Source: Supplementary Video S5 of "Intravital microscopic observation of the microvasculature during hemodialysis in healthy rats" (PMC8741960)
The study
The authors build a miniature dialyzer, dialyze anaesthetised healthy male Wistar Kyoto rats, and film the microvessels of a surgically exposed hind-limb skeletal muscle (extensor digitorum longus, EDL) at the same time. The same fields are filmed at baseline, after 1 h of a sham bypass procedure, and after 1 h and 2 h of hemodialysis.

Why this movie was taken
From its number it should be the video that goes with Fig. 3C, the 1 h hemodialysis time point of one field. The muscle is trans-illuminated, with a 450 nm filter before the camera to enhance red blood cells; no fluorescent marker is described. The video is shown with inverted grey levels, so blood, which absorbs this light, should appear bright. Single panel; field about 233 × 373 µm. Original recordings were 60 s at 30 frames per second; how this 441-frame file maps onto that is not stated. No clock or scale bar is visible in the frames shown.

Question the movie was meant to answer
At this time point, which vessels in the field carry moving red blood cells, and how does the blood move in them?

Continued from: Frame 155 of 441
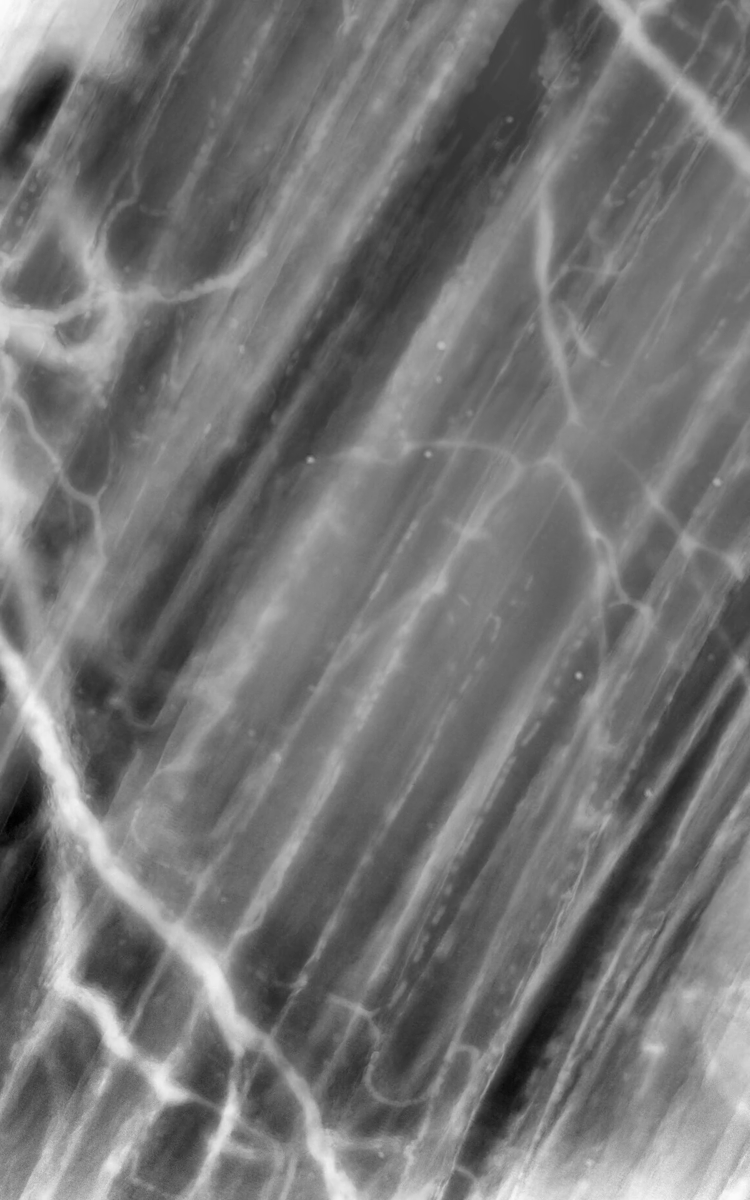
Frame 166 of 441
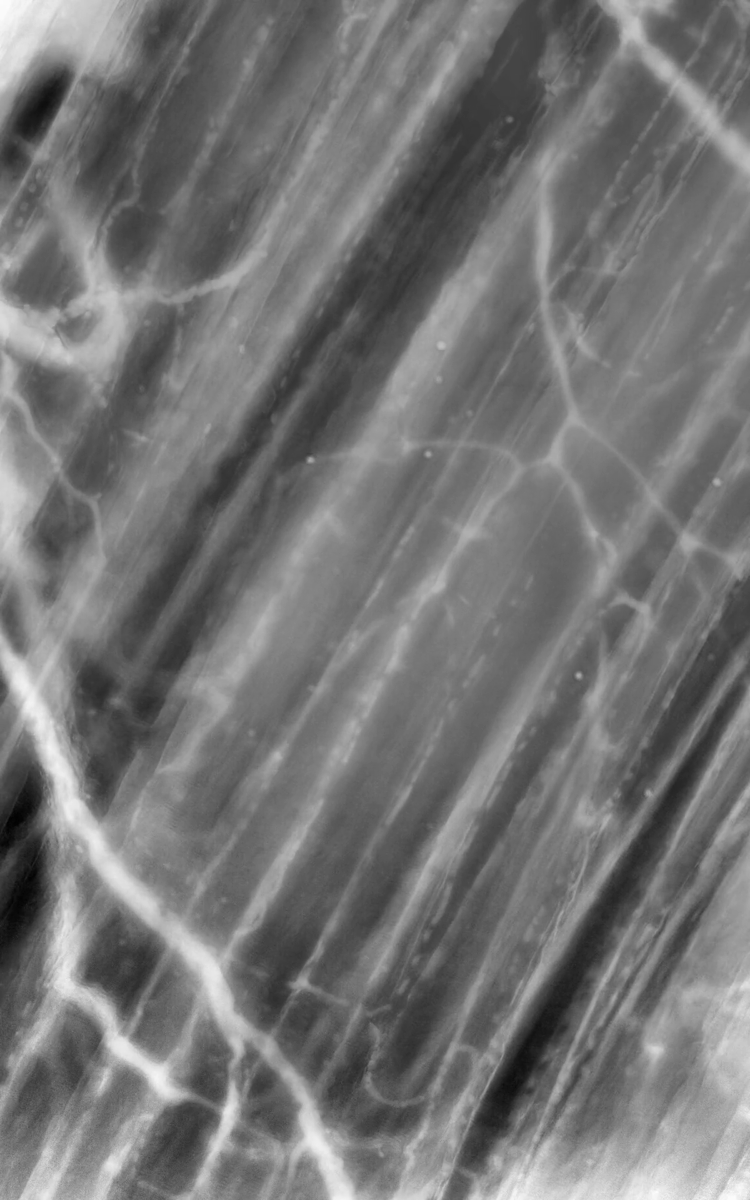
Red cells refill the terminal arteriole's fork and then its branches, so the empty stretch was a passing plasma-rich gap, not a closed vessel. The dense column first reaches the fork while the beginning of the lower branch is still nearly clear, with older cells farther along it. The opposite and lower branches then fill outward, and the side branch regains a fine line; by the end all three carry cells, at about 6 µm per frame or faster. This sequence strengthens the reading of divergent, arteriolar flow. Recovery everywhere from one trunk points to a pulse of red-cell supply from upstream, though vasomotion out of view could still produce it.

Beside the venule, the thin cross-connection also regains cells. A new train advances along it toward the venule, so the stretch between the groove capillary and the winding capillary is clearest, while the part nearest the venular wall is still faint because the train has not yet reached it. The venule stays dense and keeps flowing from its limbs into the stem.

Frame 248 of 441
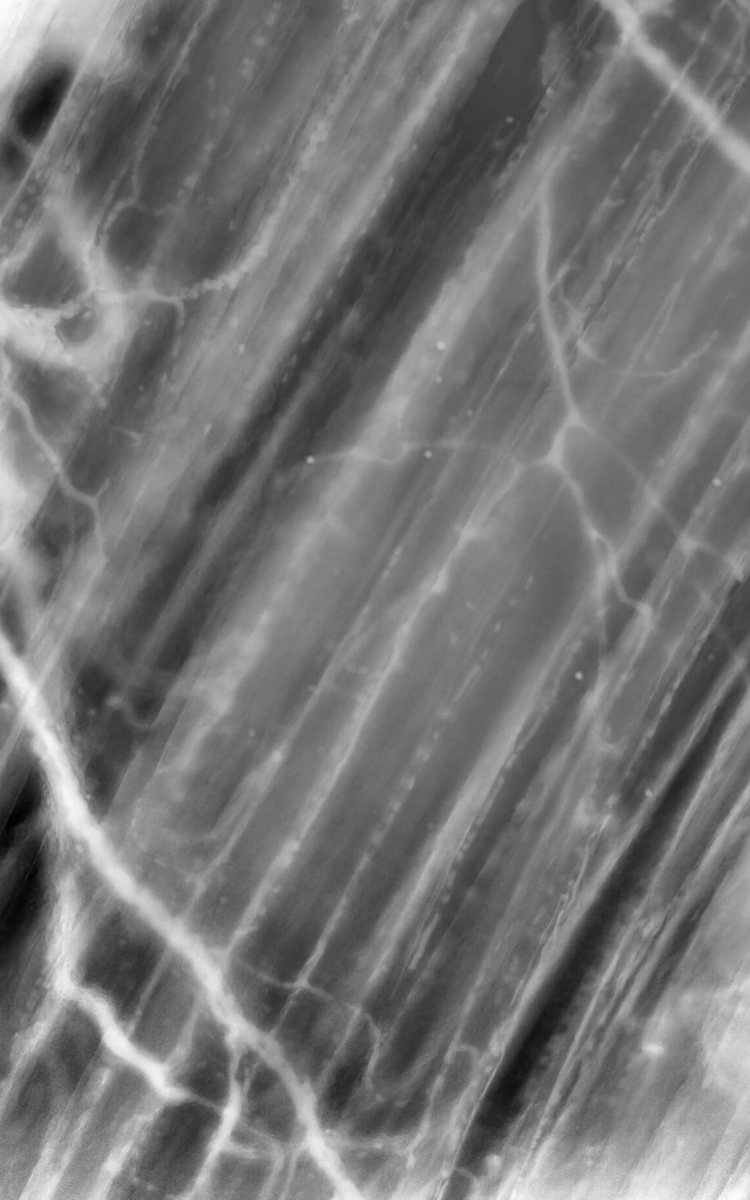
The arteriole's territory goes through a second slow phase and is recovering as this interval ends. Cells pass at 6 µm per frame or faster until about frame 205, slow to 3–4 µm between about frames 215 and 235, and are near 9 again in the opposite branch by frame 248. Branches and capillaries slow together, some groove capillaries and the tributary beside the cluster almost stopping, so the cause again lies upstream. This dip is shallower than the first pause; repeated dips would suit vasomotion of a feeding arteriole, but no wall is visible.

Beside the trunk, a spur has lengthened into a curved cross-connection spanning several fibres. Its cells enter, then stand still apart from small jumps, so this is a channel with stop-and-go flow, not steady recruitment. The groove capillary that ends at the venule moves faster for a time, then slows.

Near the venule, the thin cross-connection is now continuous from the wall to the winding capillary and drains slowly inward. The venule keeps its dense, moving column, and pale, probably white, cells roll along its walls.

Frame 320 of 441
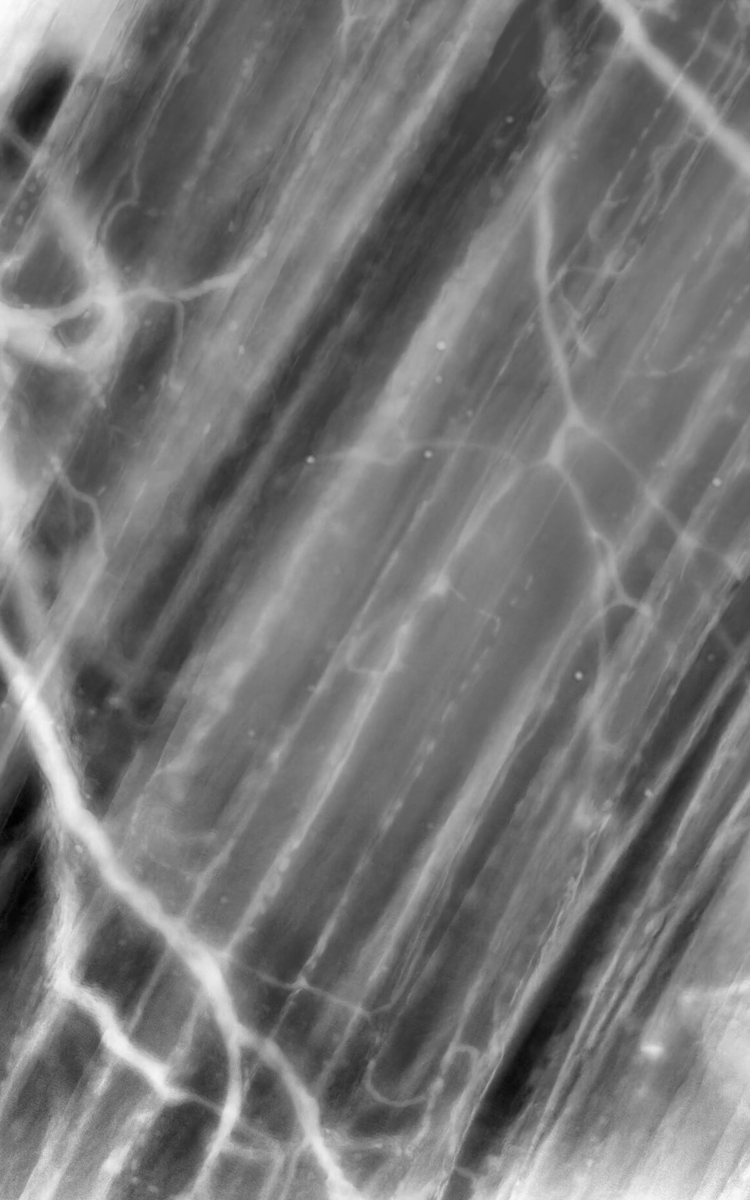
The bed speeds up strongly, with red cells moving faster through arteriole, capillaries and venule than at any earlier time. The arteriole exceeds about 11 µm per frame, one groove capillary rises from about 2 to 8, and the cross-connection's last stretch toward the venule from about 1 to 5. The tributary joining the cluster turns from beaded to smooth as its cells accelerate.

Distribution stays uneven. Just after a plasma gap, the side branch and its twig alone slow about sixfold near frames 303–313, with a clear pocket at the branch's mouth, while the trunk keeps flowing; then they release. A white cell briefly wedged there would do this, though none is resolved. The groove capillary beside the venule freezes into an unmoving stack from about frame 285. Two short mid-field links appear, and the sparse, almost still cells of a neighbouring capillary reverse and move off.

At the venule's fork, the limb along the fibres loses the pale bodies that had broken its column, while one sits at the mouth of the crossing limb and narrows its stream. Rolling leukocytes explain this better than wall constriction.

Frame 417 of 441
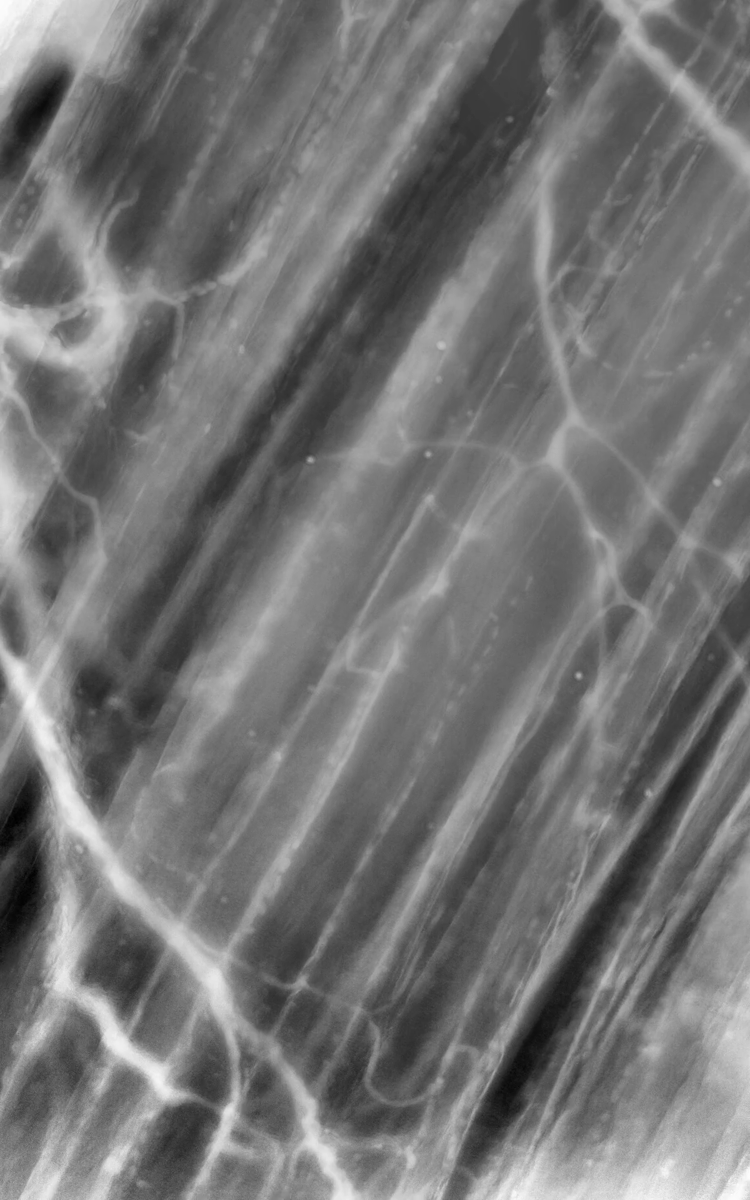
A distinct plasma-rich gap crosses the terminal arteriole and is followed by a brief hold-up of its side branch. Around frames 385–392 the gap sweeps down the whole trunk and through the fork before dense cells return. The opposite and lower branches refill at once, but the side branch and its twig creep for about ten frames with a clear pocket at their mouth, then refill by about frame 405. The selective stop probably means a white cell wedged there and then passed, though none is resolved.

Flow is otherwise fast. The curved cross-connection beside the trunk flows, stops for some 35 frames and flows again, so its cells come and go in an open channel. In mid-field, the neighbouring capillary fills with red cells through its link and becomes a continuous loop. The groove stack beside the venule does not move.

Near the venule, the winding and groove capillaries both feed the cross-connection, and their shares alternate. The pale body at the mouth of the crossing limb stays until about frame 385; a dense bolus of red cells passes it near frame 355, abruptly widening the stream.

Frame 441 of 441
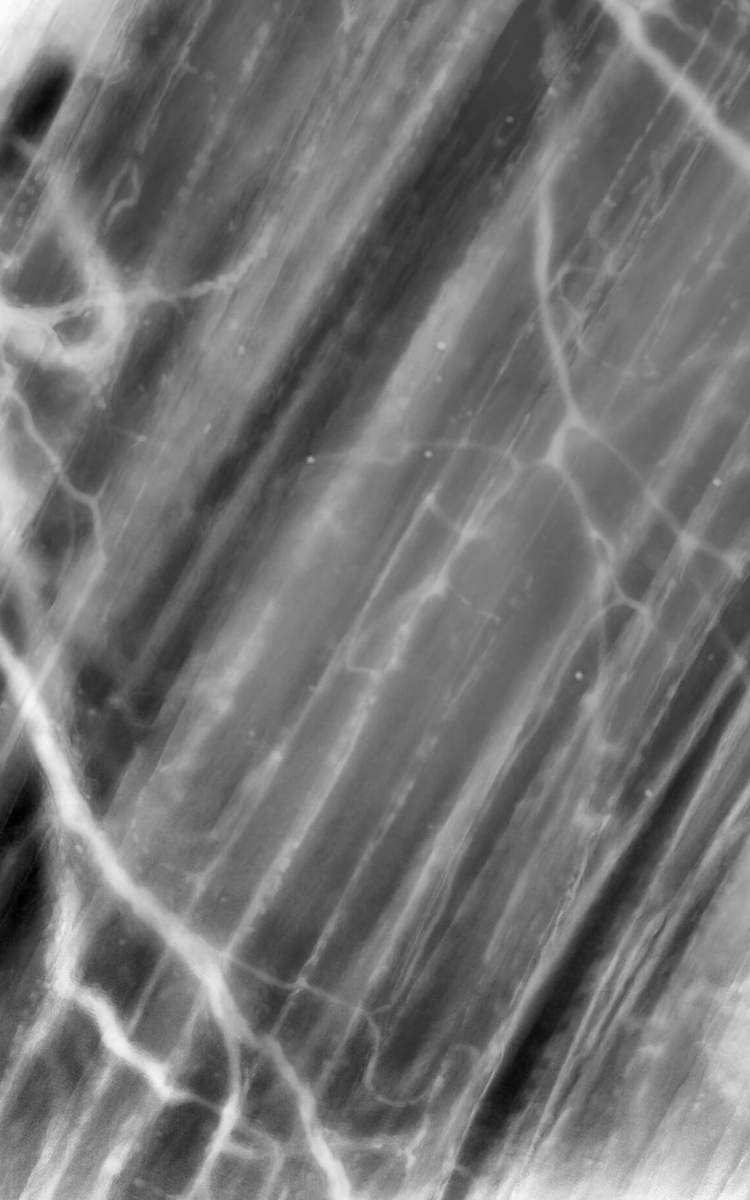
The muscle ends the movie perfused, with fast arteriolar delivery and red cells still trading places among its finest channels. In mid-field, a short link off a groove capillary gains cells partway through the interval and ends as a beaded row, probably an open channel that had carried mainly plasma. Supply falls elsewhere for the moment: the twig descending from the vessel cluster disappears as a plasma gap passes along it, and the arteriole's side branch is fainter near the fork. The thin cross-connection beside the venule stays largely filled and drains into it at 3–4 µm per frame near the wall. Its winding capillary persists, although the hook at its end fades.

The arteriole's trunk and the venule keep dense columns, with no clear narrowing. Perfusion is not complete, however: the stack of cells in the groove capillary beside the venule stays motionless while a parallel line of cells runs past, and the curved cross-connection beside the trunk stands still again for part of the interval. Pale, probably white, cells still roll along the venular wall. This movie alone cannot say whether dialysis altered the pattern; that requires the same field at baseline and after sham bypass.

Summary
Red cells reach this rat muscle through a terminal arteriole that crosses the fibres, splits, feeds capillaries in the grooves between fibres, and drains through a thin cross-connection into the large vessel, a venule. Flow in this territory waxes and wanes. Arteriolar cells pass at about 7–9 µm per frame in frames 1–34, slow near frame 50, and almost stop around frames 103–118, with slight backflow in the lower branch. Flow returns by about frame 137, dips again near frames 215–235, and is fastest after about frame 290. Plasma-rich gaps run down the trunk, most clearly at frames 149–155 and 385–392. The venule keeps flowing throughout, while pale, probably white, cells roll along its walls at about 0.2 µm per frame. With no clock, durations are uncertain. The field shifts slightly about every 34 frames, probably with breathing; at 30 frames per second that is about 54 breaths a minute, so a real-time clip of about 15 s is plausible.

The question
Most visible vessels carry moving red cells at some time. Flow diverges in the arteriole and converges in the venule and in the vessel cluster, and one full route can be followed: side branch, connecting twig, groove capillary, cross-connection, venule. Movement is not steady. Arteriole and capillaries pause together near frame 110. The curved cross-connection beside the trunk stops and starts, and the groove capillary next to the venule holds an unmoving stack from about frame 285 to the end. Vessels without visible cells may carry plasma or lie out of focus. In the companion videos of this field (presumably baseline, sham and 2 h dialysis), arteriolar flow is too fast to resolve in the first but slows at times in the other two, so slow phases are not unique to this time point. One field of one animal cannot isolate an effect of dialysis.

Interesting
1. The whole arteriolar territory nearly stops and restarts together (frames 85–137) while the venule flows on. Vasomotion upstream is likely, since in hamster muscle it can close a feeding arteriole for part of a cycle [PMC6345695]; a transient pressure fall is the alternative. I am confident of the pause, not its cause. Filming the feeding arteriole's wall together with arterial pressure would separate these.

2. Leukocytes probably roll in the venule, and one at the mouth of its crossing limb narrows the red-cell stream (about frames 285–385). Similar slow bodies appear in the three companion videos, so they are not specific to this time point. In mouse cremaster, surgical exposure alone induces rolling [PMC4396399]. I am fairly confident they are leukocytes. A leukocyte label with counts at every time point would test whether dialysis adds to it.

3. The side branch alone stalls for about ten frames after plasma gaps (near 303–313 and 394–403), with a clear pocket at its mouth. A white cell briefly wedged at the entrance would explain this; a short-lived shift of flow at the fork could too. Confidence is moderate. The same leukocyte label, at high speed, would decide.

